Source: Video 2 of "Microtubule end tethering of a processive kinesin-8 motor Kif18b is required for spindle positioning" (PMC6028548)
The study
The authors ask how Kif18b reaches microtubule ends and affects microtubule length and spindle position, using human cells and purified proteins.

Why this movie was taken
It belongs to the single-molecule tests of the full-length motor. No cells are present. Purified Kif18b-GFP (made in insect cells; green, the motor) is added at 1-10 nM with 1 mM ATP to GMP-CPP-stabilised microtubules held on glass by anti-tubulin antibodies, at 37°C. The microtubules are polarity-marked with HiLyte and rhodamine labels, shown as magenta and cyan in the first frame; which colour is which dye, and which end is plus, is not stated. The magenta is absent from the last frame, where the filaments look green; the paper does not explain this. TIRF microscopy, single panel; the Methods give 2 frames per second for such assays. The printed clock runs from 0 to 60 s. There is a scale bar, length not given.

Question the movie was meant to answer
Does Kif18b-GFP move on stabilised microtubules, and if so in which direction, how far, and what happens at the ends?

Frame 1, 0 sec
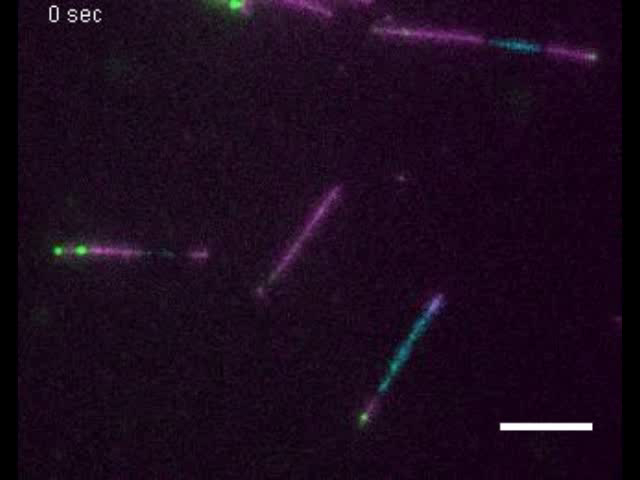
Kif18b is a kinesin-8. Motors of this family generally use ATP to step toward microtubule plus ends, where some of them shorten the filament or restrain its growth, and a second microtubule-binding site in the tail often keeps them attached for long runs. Here the full-length motor is isolated from the cell: no EB proteins or other partners are listed, so anything it does reflects the motor, its ATP and the lattice. GMP-CPP, a barely hydrolysed GTP analogue, keeps the microtubules from falling apart on their own, and the antibodies hold them still as tracks. Their two-dye segments mark polarity; in such filaments the longer extension is usually the plus-end side, but that is not stated here.

At time zero Kif18b-GFP is already bound, sparsely and unevenly. One microtubule carries a bright spot at the tip of its longer arm and another slightly further in; a second, with a long central segment, carries a spot at one end only, while a short oblique one has almost no motor. The longest microtubule breaks the pattern: its clearest motor spot sits at the tip of its shorter arm, with a fainter one on the longer arm. Ends are therefore favoured, but not yet one kind of end, and direct binding to ends could explain that. The brighter spots probably contain several motors. Whether the inner spot walks, and whether it reaches the tip and stays, will separate these possibilities.

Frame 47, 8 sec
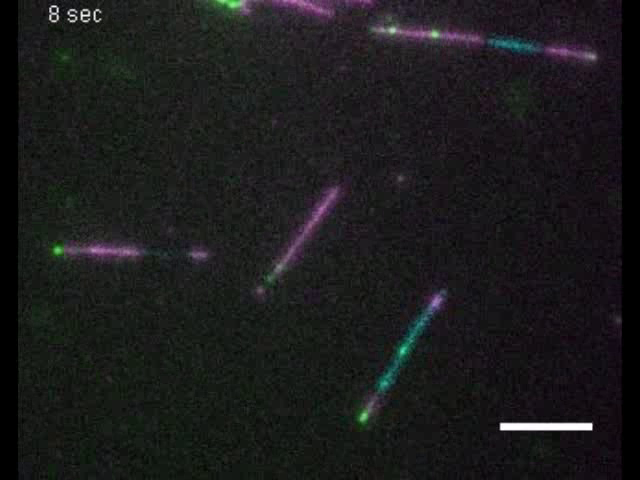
Kif18b-GFP is walking, steadily and in one direction on each microtubule. The inner spot on the first filament closed most of its gap to the tip within about 2 s and merged with the motor already there. On the longest filament, two bright spots landed on the lattice at about 0.7 s and travelled the same way at similar speeds, each covering 0.6-0.7 of a scale bar by 8 s (about 0.09 bars per second) without reversing, while a spot ahead of them reached the longer-arm end at about 4 s. Others crossed the central segment of a third filament toward its motor-bearing tip, and the first of them got there by about 7.5 s.

This unidirectional drift argues for ATP-driven stepping rather than diffusion, and shows that walking delivers motors to tips, though direct end binding may add some. Travel is toward the longer arm where both arms are clear, so probably plus-end directed.

The merged tip spot dimmed slightly at about 5 s but persisted, suggesting motor loss or bleaching alongside retention. On the short oblique filament, a motor walked down the lattice by about 3.5 s and stopped where the tubulin label ends, just short of a separate labelled spot; a second is following it. The stop may be the filament's true end or a break. No filament visibly shortened.

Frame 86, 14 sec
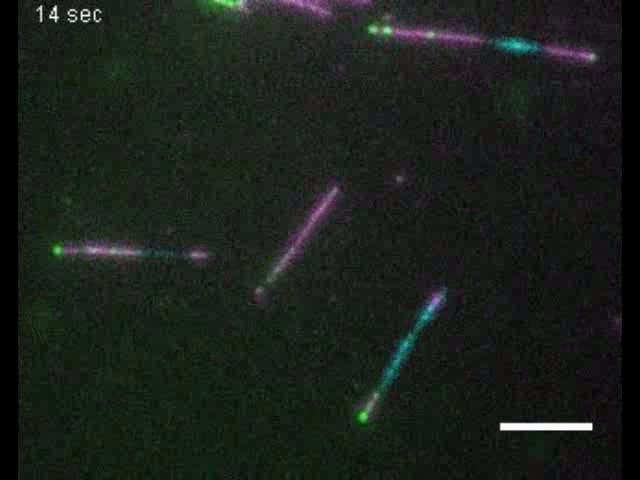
Kif18b-GFP keeps walking and then stays at the ends it reaches, so tips fill by transport. On the longest microtubule, the lead motor reached the tip at about 10 s and was still there at 14 s. The next covered about half a scale bar and nearly caught up, while a third appeared on the lattice at about 9 s and followed. None reversed, and their speeds were similar, as expected if each motor steps independently at an ATP-limited speed on an uncrowded track.

On the microtubule with the long central segment, a motor crossed from that segment into the end arm at similar speed, so the labelled boundary is no barrier. On the first filament the tip pool persisted, probably through slow release at the end, though exchange could also maintain it: two much dimmer motors, first seen on the lattice at 9-10 s, are walking toward it. Dim and bright walkers probably differ in how many fluorescent motors each carries.

On the short oblique filament, a second motor walked into the stopping point at about 9 s and its signal was lost by 12 s without a step to the spot beyond; detachment and bleaching look alike here. A third walker is already closing on the same point. No microtubule visibly shortened.

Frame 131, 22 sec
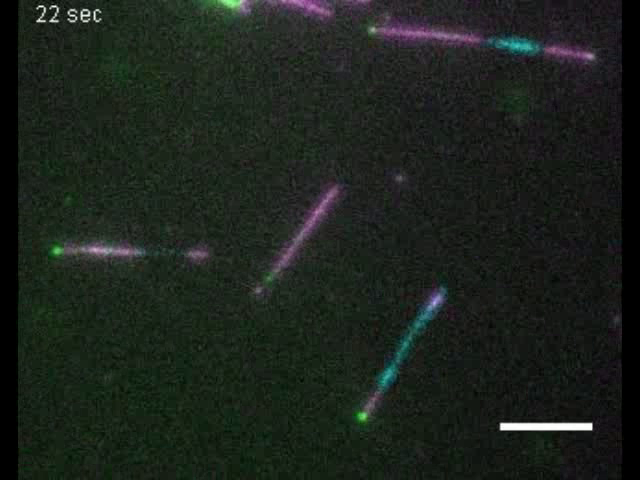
Kif18b-GFP is still delivering motors to the tips, but this interval shows that tip occupancy can be lost abruptly, one arrival at a time. On the longest microtubule, the motor that had reached the end at about 10 s was lost at about 14.7 s, when the second was still roughly 0.13 of a scale bar short. The second reached the end at about 16 s and was lost just after 17 s, with the third still about a third of a bar away; that one reached the same end at 21 s. The two dwells, about 5 s and just over 1 s, were separate. In yeast kinesin-8 an incoming motor has been proposed to release the one at the end, but neither loss needed visible contact, so spontaneous release fits at least the second. Bleaching is less likely, because the bright walkers keep their signal over longer runs. The end itself did not retreat.

On the first microtubule, two dim walkers came up to the tip at about 17 s and 21 s and its bright pool stayed, so arrival alone does not clear an end. On the microtubule with the long central segment, the incoming motor merged into a tip pool that persisted.

On the short oblique filament, the third walker reached the stopping point at about 15.5 s and its signal was mostly gone within a second. Repeated halting there favours a property of the track, a true end or a break. A further motor landed near the filament's far end at about 16 s and is walking the same way.

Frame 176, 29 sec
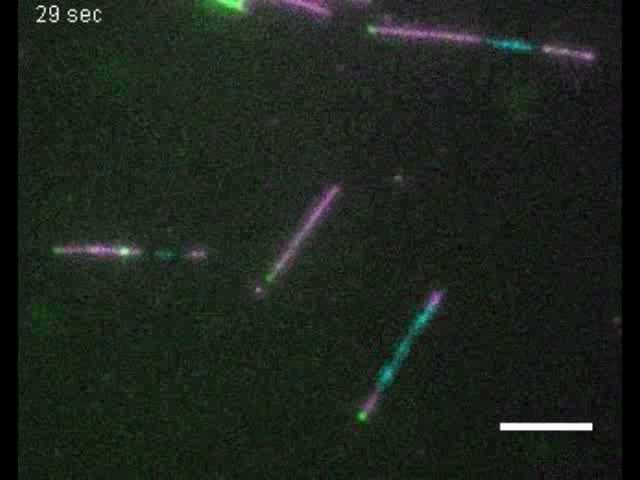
Kif18b-GFP binds the lattice and walks along whole arms. On the first microtubule, a bright new motor spot landed by 23 s near the junction with the shorter arm. It stepped steadily across the central segment and into the longer arm, covering just over half a scale bar in about 6 s without pausing or reversing. On the longest microtubule, two motors left the tip of the shorter arm at about 25 and 27 s and walked inward, and the motor signal at that tip fell as they left. Kif18b can thus occupy this end, probably the minus end, yet walks away from it, which strengthens the plus-end reading.

The long-lived tip pool on the first filament kept most of its signal until about 26.5 s, lost it within about half a second, and left a weak remainder that faded by 28 s. The bright newcomer was still far away, but a dim walker reached the tip at just that moment. Release triggered by its arrival is therefore possible here, although earlier dim walkers came up to the same tip without that effect; spontaneous release also fits. The filament end did not retreat.

On the microtubule with the long central segment, the tip pool persisted, so dwell varies between ends. On the short oblique filament, the stopping point had been nearly empty from about 24 s until the motor that landed near the far end reached it at about 28 s, a run of roughly one scale bar in 12 s.

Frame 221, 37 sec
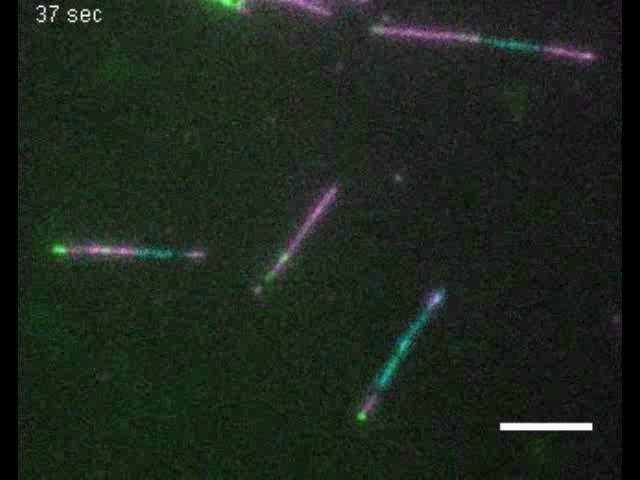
Kif18b-GFP has refilled an end that had lost its motors, so walking alone can renew a tip pool. On the first microtubule, the motor that landed near the shorter-arm junction walked the rest of the longer arm and reached the tip by 37 s. Its whole run spans about 1.4 scale bars over roughly 14 s without visible detachment. A second microtubule-binding site in the tail could support such processivity, as in the related Kif18A [PMC3213134], though this movie does not test it. A second motor became visible near the central-segment boundary by 33 s and followed at a similar speed.

On the longest microtubule, one of the motors that left the shorter-arm tip crossed the central segment and entered the longer arm at about 36 s, at an unchanged speed near 0.1 bar per second. The longer-arm tip, occupied since 21 s, lost most of its motor at about 35.5 s; a dim walker was close to it then, so its cause is open.

On the short oblique filament, a bright motor that landed on the lattice at about 31 s is nearing the stopping point but had not reached it at 37 s.

On the microtubule with the long central segment, another motor joined the tip pool at about 34.5 s and the pool persisted. No end visibly retreated despite continued delivery.

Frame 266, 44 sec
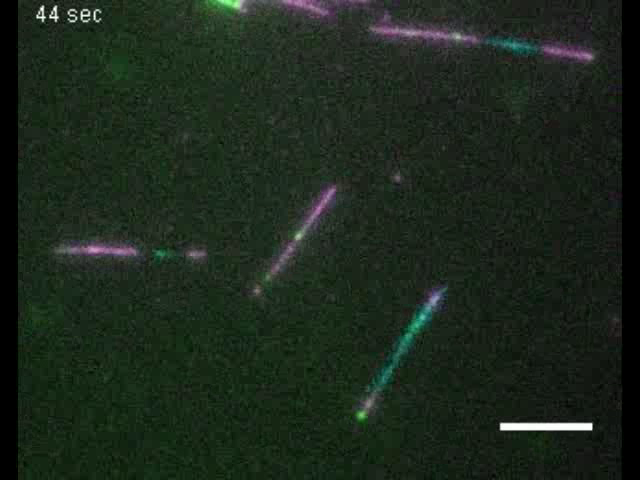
Kif18b-GFP is being lost from one end within seconds of delivery while still walking onto others, so tip occupancy here is a balance of arrival and loss. On the first microtubule, the motor that reached the longer-arm tip by 37 s was still there at 38 s and gone by 39 s. The motor behind it was still about a third of a scale bar away, so displacement by an arrival is unlikely this time; spontaneous release fits better, and bleaching is possible but this motor had kept its signal through a 14 s walk. That follower came up to the tip at about 43 s and left no lasting bright pool by 44 s.

On the short oblique filament, the bright walker reached the stopping point by 39 s and went no further; its signal was gone by 40 s. With several motors now halted at the same place, a property of the track, a true end or a break, is much likelier than peculiar motors. At about 43 s another bright motor landed mid-lattice.

On the longest microtubule, a motor first seen on the central segment at about 40 s crossed into the longer arm at a speed similar to earlier runs, while the fainter motor from the shorter-arm tip walked on ahead of it. The tip pool beside the long central segment persisted, and no end visibly shortened.

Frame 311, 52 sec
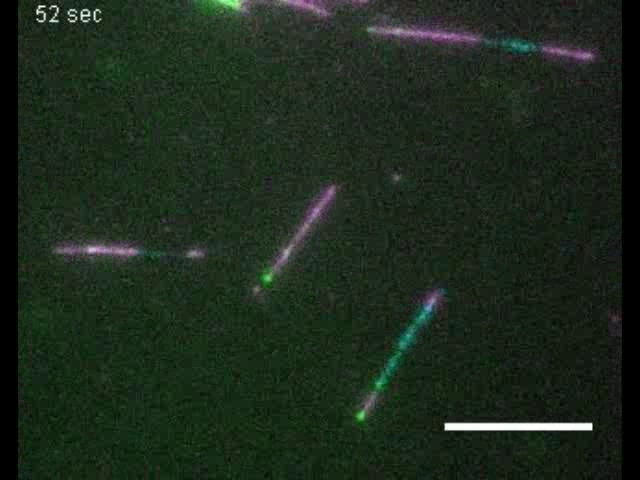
Kif18b-GFP has again walked to the stopping point on the short oblique filament. The motor that landed mid-lattice at about 43 s moved steadily toward it and reached it at about 51 s, and unlike the motor lost at 39-40 s it is still there at 52 s. A dimmer motor landed mid-lattice at about 48 s and is following. The separate spot beyond gained no obvious motor, so the track still looks interrupted there.

On the longest microtubule, the faint motor that had left the shorter-arm tip at about 25 s reached the longer-arm tip near 48 s. It covered the whole filament, about 2.4 scale bars in some 24 s, without a visible stop or reversal, so neither central-segment boundary ended its run. The brighter motor behind it kept nearly the same speed, close to half a bar in 5 s, as expected if ATP turnover sets the pace, and was still about 0.3 of a bar from the tip at 52 s. The bar is drawn longer for about a second here, although the filaments are not.

The tip pool beside the long central segment persisted, with another motor approaching from that segment. The first microtubule's longer-arm tip remained without a bright pool. No filament end visibly retreated.

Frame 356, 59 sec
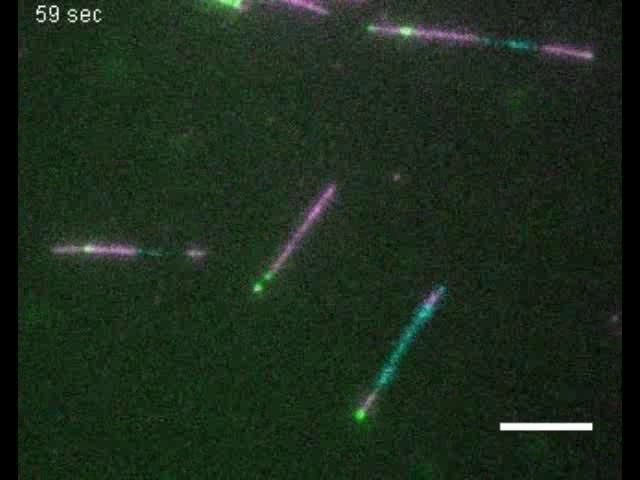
Kif18b-GFP has now appeared beyond the stopping point on the short oblique filament. That point stayed bright until about 56 s, when the following motor also came up to it. Within the next second it dimmed while the spot beyond brightened abruptly, and both carried motor at 59 s. The matched loss and gain suggest that a motor crossed, but the step of about 0.16 of a scale bar would take nearly 2 s at the usual walking speed, and no motor was seen in between. A hop across a break, with brief release and rebinding, fits better than continuous stepping; direct landing coinciding with loss at the stopping point could look the same. An end or gap that is rarely crossed therefore remains likely.

On the microtubule with the long central segment, the approaching motor walked the last stretch and joined the tip pool by about 55 s. The pool persisted, so arrival did not displace it.

On the longest microtubule, the motor first seen on the central segment at about 40 s reached the longer-arm tip at 55 s, and part of that tip signal remained. A much brighter motor that landed on the longer arm at about 52 s walked about half a bar toward the tip by 59 s. A motor that landed on the first microtubule's longer arm at about 55 s also advanced toward its tip, somewhat more slowly than most. No end visibly retreated, so this stabilised lattice shows transport and retention without detectable shortening.

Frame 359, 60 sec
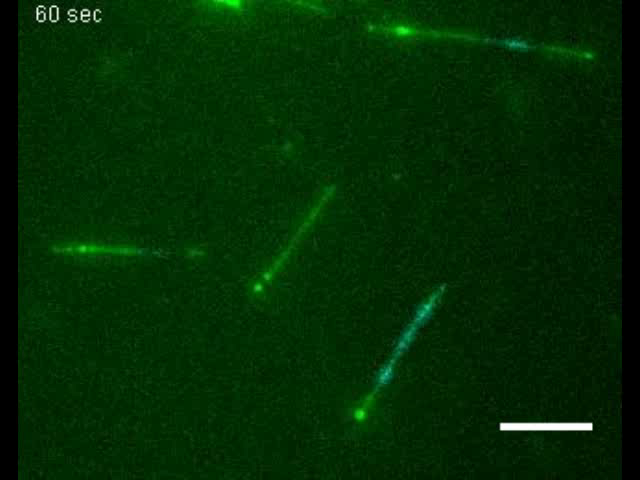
Kif18b-GFP is still walking as the movie ends, and nothing suggests a sudden change in its binding. Motors on the longer arms of the longest and first microtubules each moved slightly further toward their tips, in the same direction as before. On the short oblique filament, both the stopping point and the spot beyond kept their motor, and the tip pool beside the long central segment persisted.

No motor coating formed along the arms. The arm label drops out of the display in one frame, and the signal left in the motor channel was already there at a similar strength, hidden under the label; it is present from the start, so it is probably dye bleed-through. The motor signals themselves hardly change across the step.

Over the minute, single runs, arrivals and losses support directional, processive transport, probably plus-end directed, with tip dwell ranging from about a second to the whole movie. No filament visibly shortened, so this assay gives no sign of depolymerase activity on GMP-CPP lattice. Later work likewise reports that full-length Kif18b-GFP accumulates at plus ends without depolymerising such microtubules [PMC7617936]; effects on dynamic microtubules in cells remain untested here.

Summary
Purified Kif18b-GFP lands on stabilised microtubules, walks one way along each, and collects at the end it reaches. Motors were already at some ends at 0 s, including the shorter-arm tip of the longest microtubule, so part of the early end signal cannot be traced to walking. About thirty runs went the same way on each filament, mostly at 0.08-0.1 scale bars per second, with none reversed, as expected for independent ATP-driven stepping. On the longest microtubule, motors reached the longer-arm tip at about 10, 16 and 21 s; the first was lost at 14.7 s and the second at 17 s, each before the next arrived. On the first microtubule, the tip pool was lost at about 26.5 s. A motor that had landed near the shorter-arm junction by 23 s refilled it by 37 s, but that signal was gone by 39 s. Beside the long central segment, the tip pool lasted throughout while new motors kept joining it. On the short oblique filament, motors repeatedly halted before a separate spot, which gained motor at about 57 s. Tip occupancy thus reflects delivery balanced against loss, although bleaching may contribute. No filament visibly shortened.

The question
The movie answers this partly. Movement is clear: runs throughout are directional and without reversals. Travel toward the longer arm, and away from the shorter-arm tip at 25-27 s, suggests plus-end direction, but the polarity key is not given. The longest followed run, at 25-48 s, covered the whole of the longest microtubule, about 2.4 scale bars, and ended at the tip, so the track may have cut it short. Absolute distance and speed need the bar length; at the roughly 350 nm/s reported for this motor [PMC7617936], the bar would be about 4 µm. At ends, motors are retained from one or two seconds (16-17 and 37-39 s) to the whole minute beside the long central segment. No shortening was detected, but one minute on GMP-CPP lattice cannot exclude slow or condition-dependent depolymerisation.

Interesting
1. Tip retention differs between ends. Some ends lose motor within seconds, while one stays occupied. That end received several visible deliveries, at about 7.5, 17, 34.5 and 55 s, so resupply may explain part of it; end structure or protofilament number could explain the rest. I am confident of the difference in signal, not its cause. Bleaching alone is unlikely for the shortest dwells, because bright motors kept their signal through walks of about 14 s. Dwell times at several laser powers would separate release from bleaching, and sparse labelling among dark motors would reveal exchange.

2. Losses at tips do not share one relation to arrivals. At 17 s on the longest microtubule and 38.5 s on the first, the next visible motor was about a third of a scale bar away, which argues moderately against release needing an arrival. At 26.5 s on the first, however, a dim walker reached the tip just as the pool was lost, so triggered release remains possible there. A bleached motor could also arrive unseen. Dwell time measured against motor concentration would test it.

3. Motors halted repeatedly at one site on the short oblique filament, where the tubulin label ends, and signal later jumped to the spot beyond within a second, faster than walking would carry it. A break that is rarely hopped could do this; I hold this tentatively, since direct landing beyond remains possible. Electron microscopy of the same filament, or engineered lattice gaps with faster imaging, could decide.

